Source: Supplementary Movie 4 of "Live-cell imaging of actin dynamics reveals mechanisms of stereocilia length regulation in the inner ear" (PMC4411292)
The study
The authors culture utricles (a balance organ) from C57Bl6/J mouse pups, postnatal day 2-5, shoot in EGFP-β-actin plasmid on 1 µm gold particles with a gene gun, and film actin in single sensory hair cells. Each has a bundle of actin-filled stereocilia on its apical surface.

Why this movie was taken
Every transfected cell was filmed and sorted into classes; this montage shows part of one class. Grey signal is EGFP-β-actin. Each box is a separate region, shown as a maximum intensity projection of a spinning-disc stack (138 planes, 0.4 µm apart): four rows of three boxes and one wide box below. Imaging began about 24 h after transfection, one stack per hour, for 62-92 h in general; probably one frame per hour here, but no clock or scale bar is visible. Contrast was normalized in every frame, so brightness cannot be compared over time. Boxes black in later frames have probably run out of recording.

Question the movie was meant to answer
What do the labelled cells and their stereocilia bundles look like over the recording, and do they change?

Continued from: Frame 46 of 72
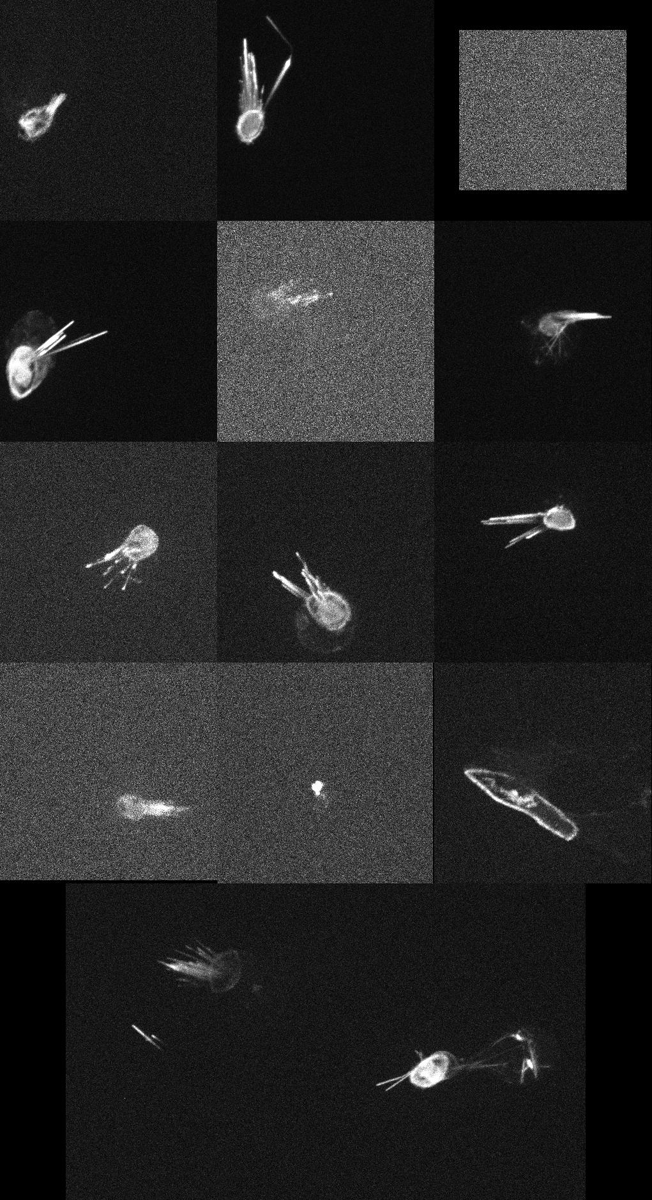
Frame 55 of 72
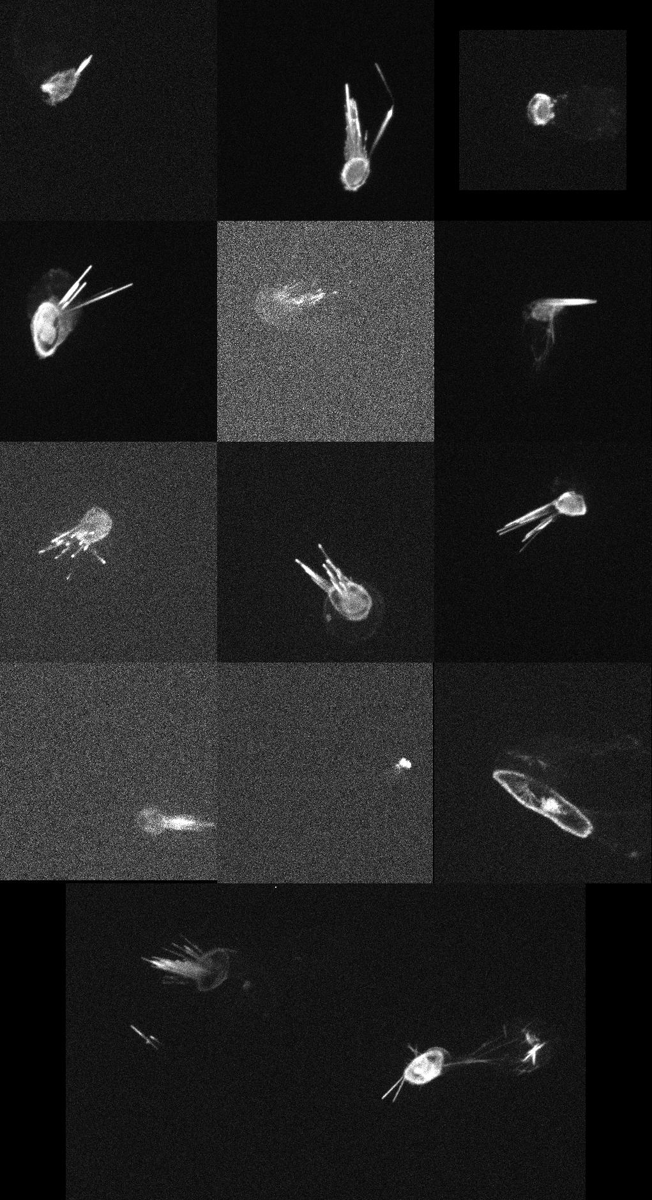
The radial-process cell was also out of range rather than gone: it returns within an hour with its apex and several rods, supporting the sinking explanation. Over the next hours its apex resolves into a compact ring beside a faint rounded cell body, while the rods fade from view one after another. True bundle loss is possible, but tilting or the brighter apex masking dim stereocilia could look the same, so its health remains uncertain.

Other survivors keep their stereocilia for roughly nine more hours. The fragmented bundle keeps its patches as its apical outline becomes clearer. The kinked rod stays bent, but projected lengths in its cell are drifting apart: since the first hours the main sheaf has lengthened by about a fifth and the outer rod shortened by nearly as much, while the apex keeps almost the same width. Both the sheaf and the outer rod have also swung, so pivoting can explain this as well as unequal growth and shrinkage.

The supporting cell gathers its inner cluster into a dense focus with strands reaching toward its persistent belt, perhaps through actomyosin contraction. In the wide region, actin at the far end of the bright cell's filaments, probably within its own body, rearranges into a star-like cluster.

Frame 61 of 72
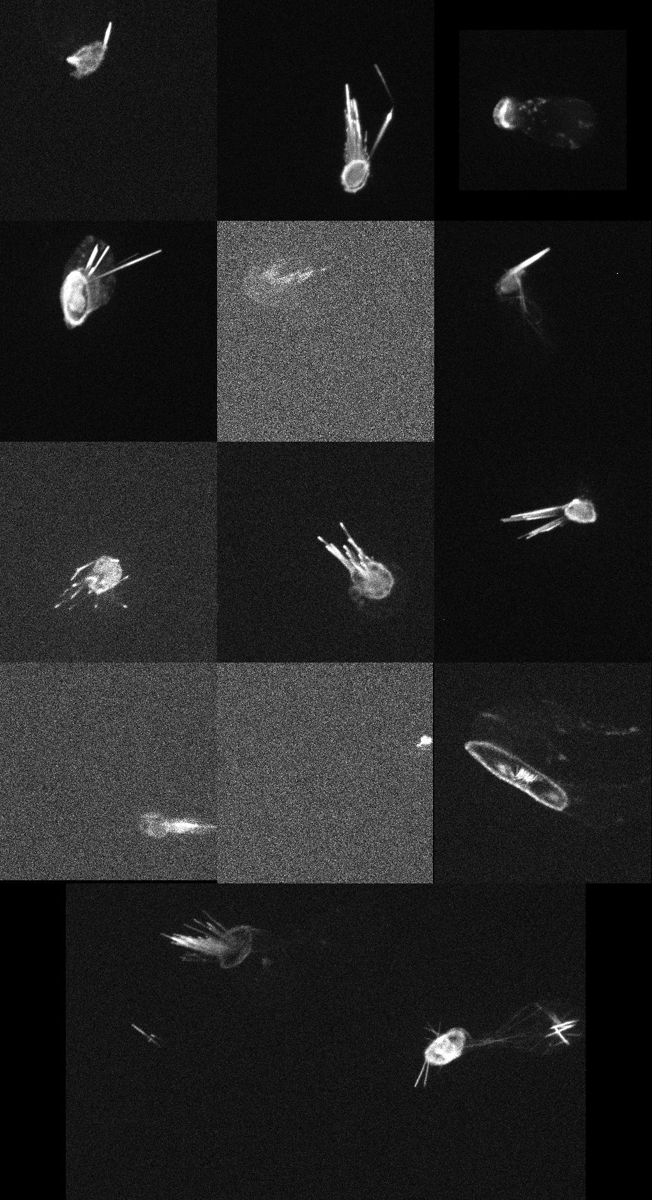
The radial-process cell now looks less healthy. Its compact apical ring turns into an edge-on cap on a faint, flask-shaped body, and actin specks accumulate in that body over about six hours. The cell has probably tipped onto its side. A side view should show stereocilia projecting beyond the cap, yet none are visible, so true bundle loss becomes likelier than the earlier masking explanation. Degeneration is plausible, but death is not shown.

Survivors keep their stereocilia. Patchy labelling persists, even in a cell displaced far between two frames. In the narrow-sheaf cell, rods separate within an hour and come back together by the next, so pivoting explains at least part of their apparent shortening. The thick bundle turns gradually with its apex.

The supporting cell's dense focus loosens into a few short, parallel strands inside its intact belt, arguing against steady contraction. In the wide region, the star-like cluster resolves into straight, crossing rods, perhaps stiff actin bundles within the bright cell's own body.

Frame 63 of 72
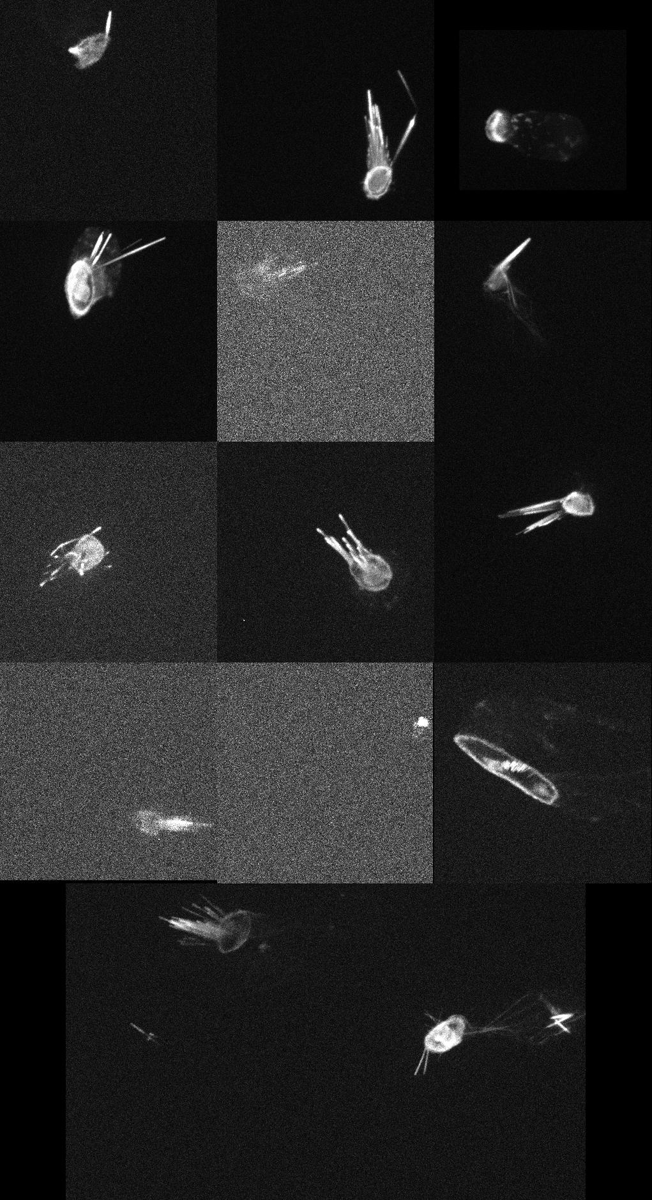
The surviving hair cells hold their stereocilia through about two more hours, with only slow changes in posture. The kinked rod stays bent, and patchy rods keep their gaps, so the labelled cores again show no rapid refilling. The thick bundle continues its gradual turn without obvious shortening, which fits rotation or tilting of the apex better than actin turnover, and the late-labelling cell's spike turns while keeping its length. In the cell with a speckled apex, rods shift around the apical disc as the whole cell is displaced, probably through tilt and splaying.

The radial-process cell keeps its edge-on cap and speckled body, still with no visible stereocilia. It has neither recovered nor collapsed, so bundle loss remains likely but death unproven. The supporting cell's inner strands line up as a row of short parallel bars while its belt stays intact, more like rearrangement than progressive contraction. In the wide region, the crossing rods change angle but stay straight, as stiff actin bundles would if they pivoted or tilted.

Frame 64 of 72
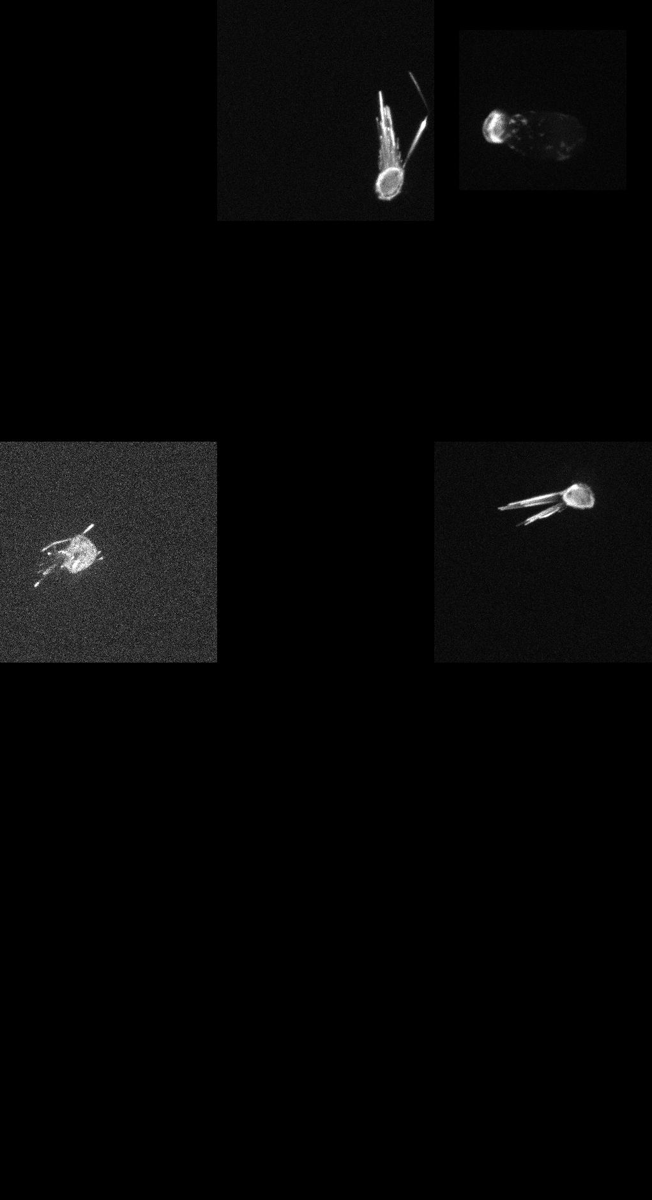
The four cells still being recorded show no clear change: their hair bundles and apical actin persist over about an hour. Nine regions go completely black at once, background noise included, so their recordings have ended and this is not mass cell death. Several hair cells there were last seen with stereocilia still projecting from labelled apices, and the supporting cell with its junctional belt intact. Whether that belt's narrowing would have closed a gap, and what the crossing rods in the bright cell's body were, stay unresolved.

Among the remaining cells, the kinked rod is still bent beside its sheaf, and the bundle with two diverging groups of rods keeps its spread and length. The speckled-apex cell keeps patchy rods around its disc; their small rearrangement fits tilt or splaying, and weak signal makes any apparent gain or loss unreliable. The radial-process cell retains its cap and speckled body but still shows no stereocilia, so only its apical actin persists.

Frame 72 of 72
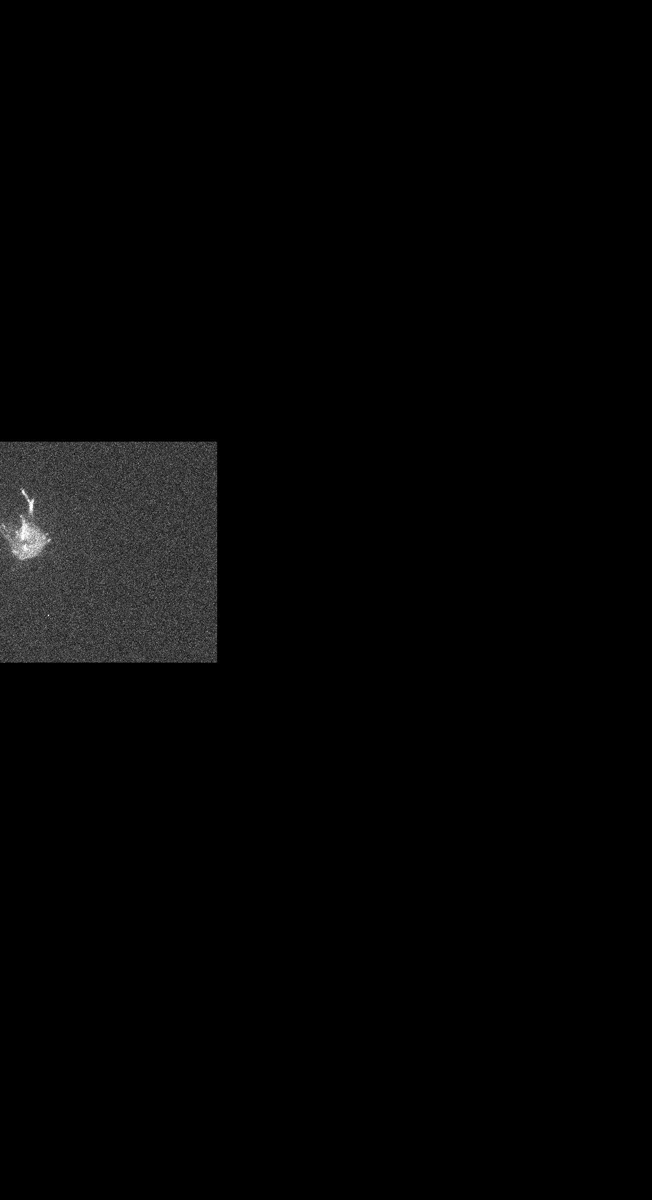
The hair cells that still had stereocilia keep them to the end of recording. The kinked rod stays bent beside its graded sheaf and apical ring through a repositioning jump until its recording stops, and the diverging bundle is intact when last seen. The radial-process cell's recording ends with its bundle loss and possible degeneration unresolved.

Only the speckled-apex hair cell clearly changes. Its rods swing round the apex over several hours, and two converge into a fork. One of them is visibly curved for part of this time, so it flexes as well as pivoting or tilting. The cell also drifts to the edge of its field, cropping other rods, so their disappearance is not evidence of disassembly.

Across the movie, persistent rods and patchy label favour stable cores over rapid treadmilling, in line with other work placing most actin exchange at the tips (PMC10259482). Label nevertheless spread down some rods from their tips. In the kinked rod's cell, the sheaf ended about a quarter longer and the outer rod about a fifth shorter in projection than in the first hours, which pivoting or real length change could explain. The actin losses that were clearly sudden involved whole cells, not individual stereocilia.

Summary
Utricular hair cells convert head movement into electrical signals with graded, actin-filled stereocilia anchored in the cuticular plate. EGFP-β-actin labels where newly made actin enters. Probably one frame was taken per hour, from about 24 h after transfection.

Most surviving hair cells kept their labelled rods for roughly 60 h, until recordings ended, nine of them together at frame 64. Label spread from the tips down several rods of the radial-process cell in the first day, and a late-labelling cell developed a ring and then a projecting bundle. Rods mostly swung, splayed and realigned, and some apices sank out of range and returned (about 19-23 h and 38-46 h of imaging).

Losses mostly involved whole cells. Two cells lost most of their actin by about 8 h; the adjoining pair and the large outline in the wide region collapsed in the same interval at about 24 h, with blebs or rounded bodies that suggest death, and the pair fragmented by about 28 h. The radial-process cell probably lost its bundle between about 50 and 60 h while keeping apical actin. A supporting cell narrowed by about 40% and rearranged its inner strands within an intact junctional belt. Persistent patchy label favours stable cores over rapid treadmilling.

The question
The movie answers this partly. Labelled hair cells show an apical disc or ring and a bundle, often splayed and unevenly labelled (frame 1). Their posture changes, but their rods generally persist: the kinked rod and its sheaf are recognisable in frames 1, 19, 36, 61 and 70. In the fragmented bundle patches also remain, though some run together by about frame 25 and the signal is noisy by 61. Other cells change drastically, with collapses by frames 9 and 25 and an altered radial-process cell by 55-61. Tilt, drift, projection and per-frame normalization prevent reliable measurement of small length changes or slow turnover. The movie carries no class label, but two companion montages are titled "damaged" groups 2 and 3, so this is probably group 1; splayed bundles, deaths and a tipped cell fit that, and such cells should not be taken as representative.

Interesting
1. Some stereocilia keep label in separate patches, while others fill from the tip down. Patches could mark local repair: in other work, newly made actin enters gaps in damaged cores, and γ-actin gathers there with the help of XIRP2 (PMC10259482). Tip-first filling resembles addition around a stable core in cochlear hair cells (PMC12215623). The patterns are clear; repair is a guess, because weak expression or membrane debris could look similar. Photobleaching single patches and staining for XIRP2 or γ-actin would test it.

2. In the cell with the kinked rod, the sheaf appears about a quarter longer and the outer rod about a fifth shorter by the end than in the first hours, while the apex keeps nearly the same width and the kink persists. Rods on one cell may change length independently, but both groups also swing by 10-16 degrees, so I have only moderate confidence. Measuring rod lengths in the original three-dimensional stacks would decide it; electron microscopy could show whether the kink is a broken core or two rods touching.

3. The supporting cell narrows after its neighbouring hair cell disappears, while strands gather inside its belt as short parallel bars. It may be reshaping to close a gap through actomyosin, but its outlined area falls by about a fifth, whereas mouse supporting cells usually expand by about 30% after hair-cell loss (PMC13237412). I therefore have low confidence; tilt could narrow the outline and one cell is no control. Laser-ablating a hair cell while imaging membranes, with and without myosin II inhibition, would test it.

